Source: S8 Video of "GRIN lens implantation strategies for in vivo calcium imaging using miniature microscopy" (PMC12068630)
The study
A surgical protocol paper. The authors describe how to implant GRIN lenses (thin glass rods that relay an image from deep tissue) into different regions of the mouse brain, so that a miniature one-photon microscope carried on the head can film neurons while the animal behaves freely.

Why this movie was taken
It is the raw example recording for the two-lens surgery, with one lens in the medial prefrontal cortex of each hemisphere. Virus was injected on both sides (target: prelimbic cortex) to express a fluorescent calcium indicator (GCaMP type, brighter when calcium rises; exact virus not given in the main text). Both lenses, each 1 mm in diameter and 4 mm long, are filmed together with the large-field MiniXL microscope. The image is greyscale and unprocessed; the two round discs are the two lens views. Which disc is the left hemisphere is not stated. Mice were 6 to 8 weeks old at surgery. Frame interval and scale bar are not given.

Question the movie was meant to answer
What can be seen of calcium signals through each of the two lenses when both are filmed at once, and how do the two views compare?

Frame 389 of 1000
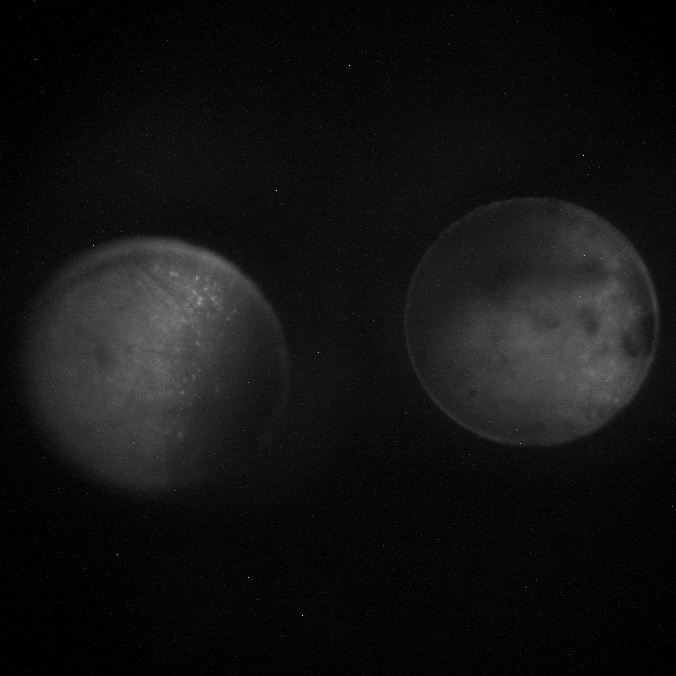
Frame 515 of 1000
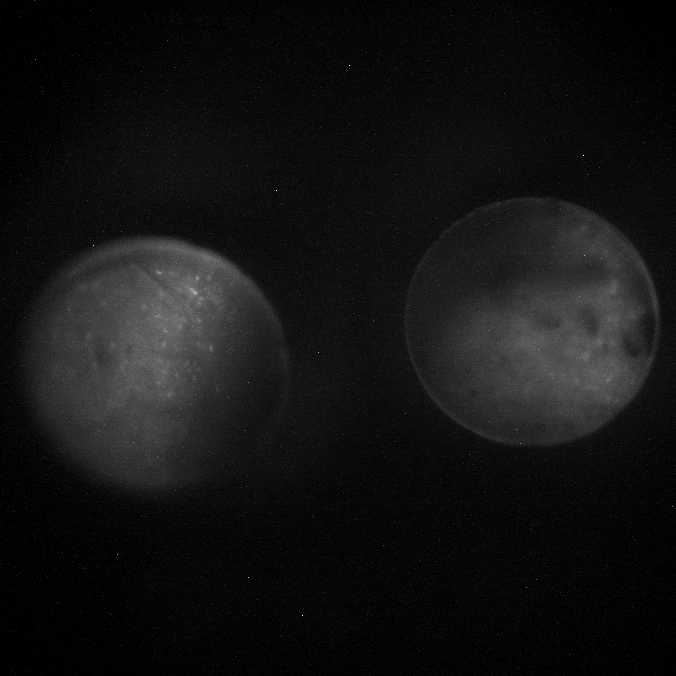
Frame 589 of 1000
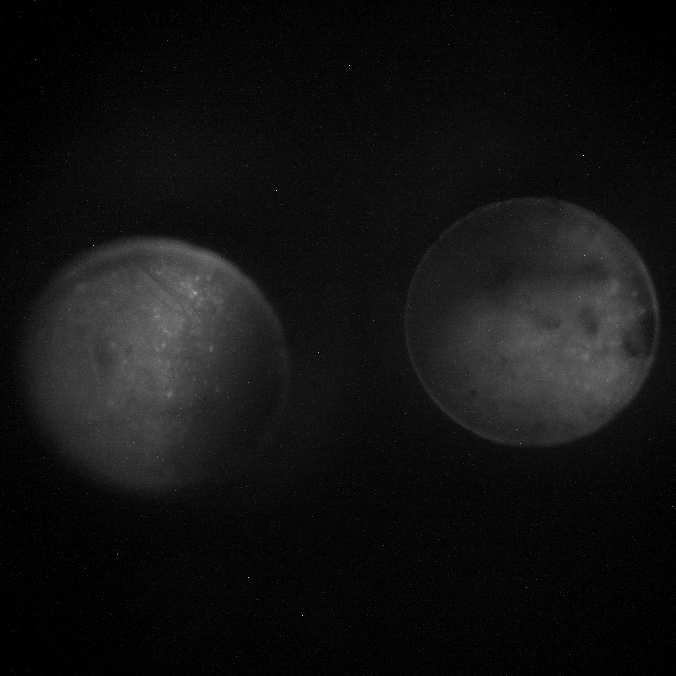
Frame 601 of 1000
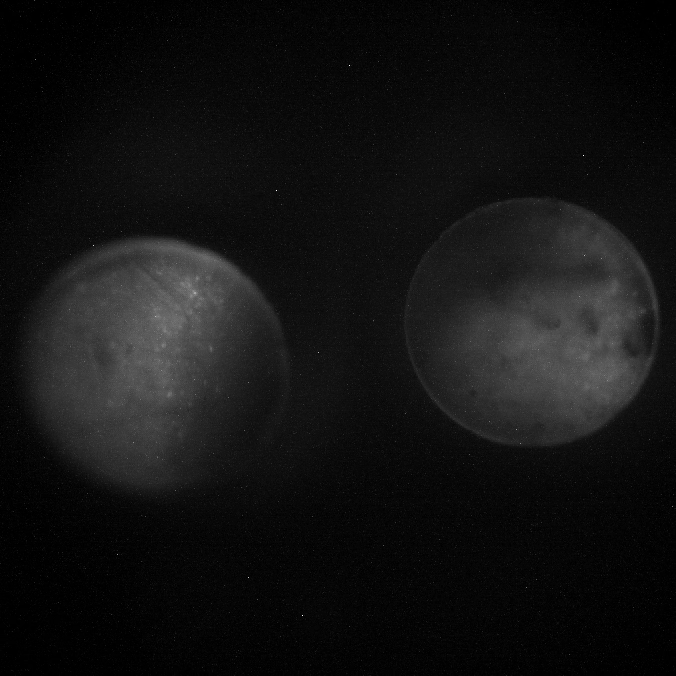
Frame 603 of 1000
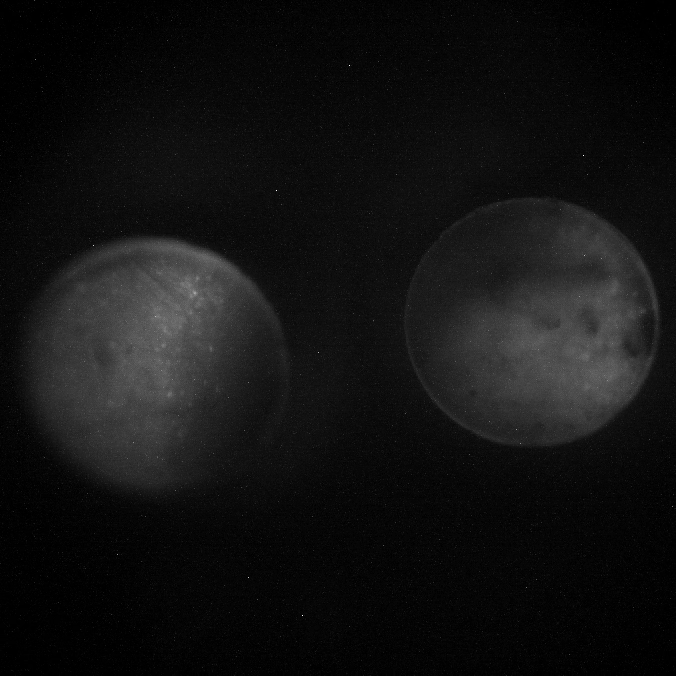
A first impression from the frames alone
Two sets of neurons appear to take turns, and the same members return together. Frames: around 343-428 the cluster is dominated by compact round somata, including an inner round cell and edge cells toward the dim sector. Around 485-628 the elongated inner soma dominates while the isolated border cell is bright; a compact cell farther down the border is also visible near 599-603. A round set, apparently including the same inner round cell, stands out again around 799-913. By 970-999 the elongated soma, the isolated cell and the border cell are back together. The notes report each exchange separately, not that the same combination returns. Inference: this could be a recurring local ensemble alternating with another one, perhaps through shared inhibition. A slow focus swing between two layers could give the same alternation. Only about two cycles are visible, and both sets are partly lit around 649-770.

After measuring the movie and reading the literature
Prefrontal cells brighten individually, not as alternating teams
Neurons seen through one brain lens brighten and fade at different times; only 4 of 38 cells followed the supposed take-turns pattern clearly, so two alternating teams are not supported, although a trio of cells that were bright together twice cannot be ruled out.

Limits first: no behaviour, red marker or longer session exists here, so inhibition, cell type and cause are untested.

The reader saw two groups of prefrontal neurons apparently taking turns. The cells described are in the left disc, labelled left mPFC by the source. After aligning the movie (shifts within 0.6 pixel) I traced 211 spots there and 129 in the right disc; 38 belong to the cluster and border.

The transients are real. The elongated soma is bright at 459-639 and 933-997, and the isolated border cell at 1-165, 431-637 and from 893. They overlap twice, as noted.

The two-team pattern is not supported. Six of 38 cells favour both round windows and five both elongated windows, as shifted traces give (5.8 and 4.8). By a strict criterion, one cell follows the round pattern and three the elongated one; the latter is more than chance before correcting for chosen windows (p=0.019). The supposed single round cell is two touching spots: one does favour both round windows, the other is nearly silent in the second and returns with the elongated set. Different edge cells dominate the two round phases, and the lower border cell has one strong bout. At the start, omitted from the finding, the isolated cell is bright while the elongated soma is off.

As populations, the round windows do not resemble each other (r=-0.14). The elongated windows do slightly (r=0.17, p=0.001 uncorrected), with or without the named cells, but every shifted data set contains a pair of distant windows at least that alike (p=1.00). The alternation score (p=0.03) disappears without the named cells (p=0.62). The test found planted alternation in 60% of cells but missed 30%, so a small group remains possible.

Focus deserves more weight than I first gave it. Left-disc sharpness indices are higher in both elongated windows, and regressing them out removes the similarity. Yet across the 38 cells they explain no more than shifted indices do (p=0.47), and cells move in both directions. A small focus contribution is unresolved.

General clustering of traces occurs in both other movies opened and is not turn taking.

The source plots only irregular example traces; its bilateral surgical figure and protocol section show no activity. Recurring cortical ensembles are known (nearest paper), as are behaviour-defined prefrontal sets. What remains is an unproven trio in a clip of about 45 s (inferred). My conclusion: staggered single-cell activity grouped by eye.

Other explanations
1. Small recurring group (elongated soma, isolated cell, (209,277)), about 10%. For: 3 of 38, p=0.019 uncorrected; two joint bouts. Against: isolated cell bright without the elongated soma at the start; pair p=0.15; search-corrected p=1.00.
2. Focus change contributing to the recurrence, about 10%. CORRECTION to my first draft: the left-disc focus indices DO separate the windows. Rim sharpness z: elongated windows 0.72, 1.72; round -0.30, 0.22. Dark-spot contrast: 0.49, 1.51 against 0.07, -0.80. Regressing out both takes elongated-window similarity from 0.17 to -0.32 and the alternation score from 0.11 to -0.12. Isolated cell vs dark-spot contrast r=0.64 (p=0.05); elongated soma vs left rim r=0.31 (p<0.01) and vs right dark spot r=0.71. Against focus as the main driver: the rim index varies only 1.3%, the two indices explain no more of the 38 traces than when shifted (R2 0.126 vs 0.128, p=0.47), cells split 14 up/24 down and 20/18, and the right rim index does not separate the windows. The indices can themselves be contaminated by tissue brightness, so regression may remove real signal. Needs a red marker.
3. Motion, about 1%: shifts within 0.6 px, common to both discs.
4. Codec smoothing, about 1%: frame-change jumps near 251, 499, 749, 965; may blur transients.
5. Shared inhibition: untested. Close pairs are mildly negative (-0.10 to -0.12), as my background filter would produce.

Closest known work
Nearest: PMC8376248 (opened, passages), recurring spontaneous ensembles in mouse visual cortex, detected with circular-shift surrogates; same kind of claim and null, different area, far more data. Nothing is left as new here beyond an unproven trio of cells.
PMC12154187 (opened, passages), MiniXL paper: same device and bilateral lens type; reports socially excited/inhibited cells and inter-hemispheric correlation; no alternating local ensembles in the passages read.
PMC9432833 (opened, passages): two prelimbic GABAergic sets preferring new or old mice, defined by behaviour.
PMC13540613 (opened, passages): mPFC task-phase profiles, trial locked.

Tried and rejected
Free A-B-A-B search: nothing in the left cluster (p=0.95), but planted alternation was also missed (p=0.13, 0.35), so not counted. Silhouette test: p=0.13 and 0.08 in the cluster; it missed one weaker planted case (p=0.12) and found three stronger; significant in the whole left disc, right margin, S9 and S2. Named-eight test (p=0.01) is circular. Fraction of strongly negative pairs is above null everywhere, but planted alternation does not raise it. Right disc: alternation not above null in all cells (p=0.93) or in its margin (p=0.85, 0.42); elongated-window similarity there p=0.003 over all cells and 0.06 in the margin, so that recurrence is not special to the left cluster. My first statement that the left rim index did not separate the windows was wrong and is corrected under rivals. Only every second frame was available, without CNMF-E.

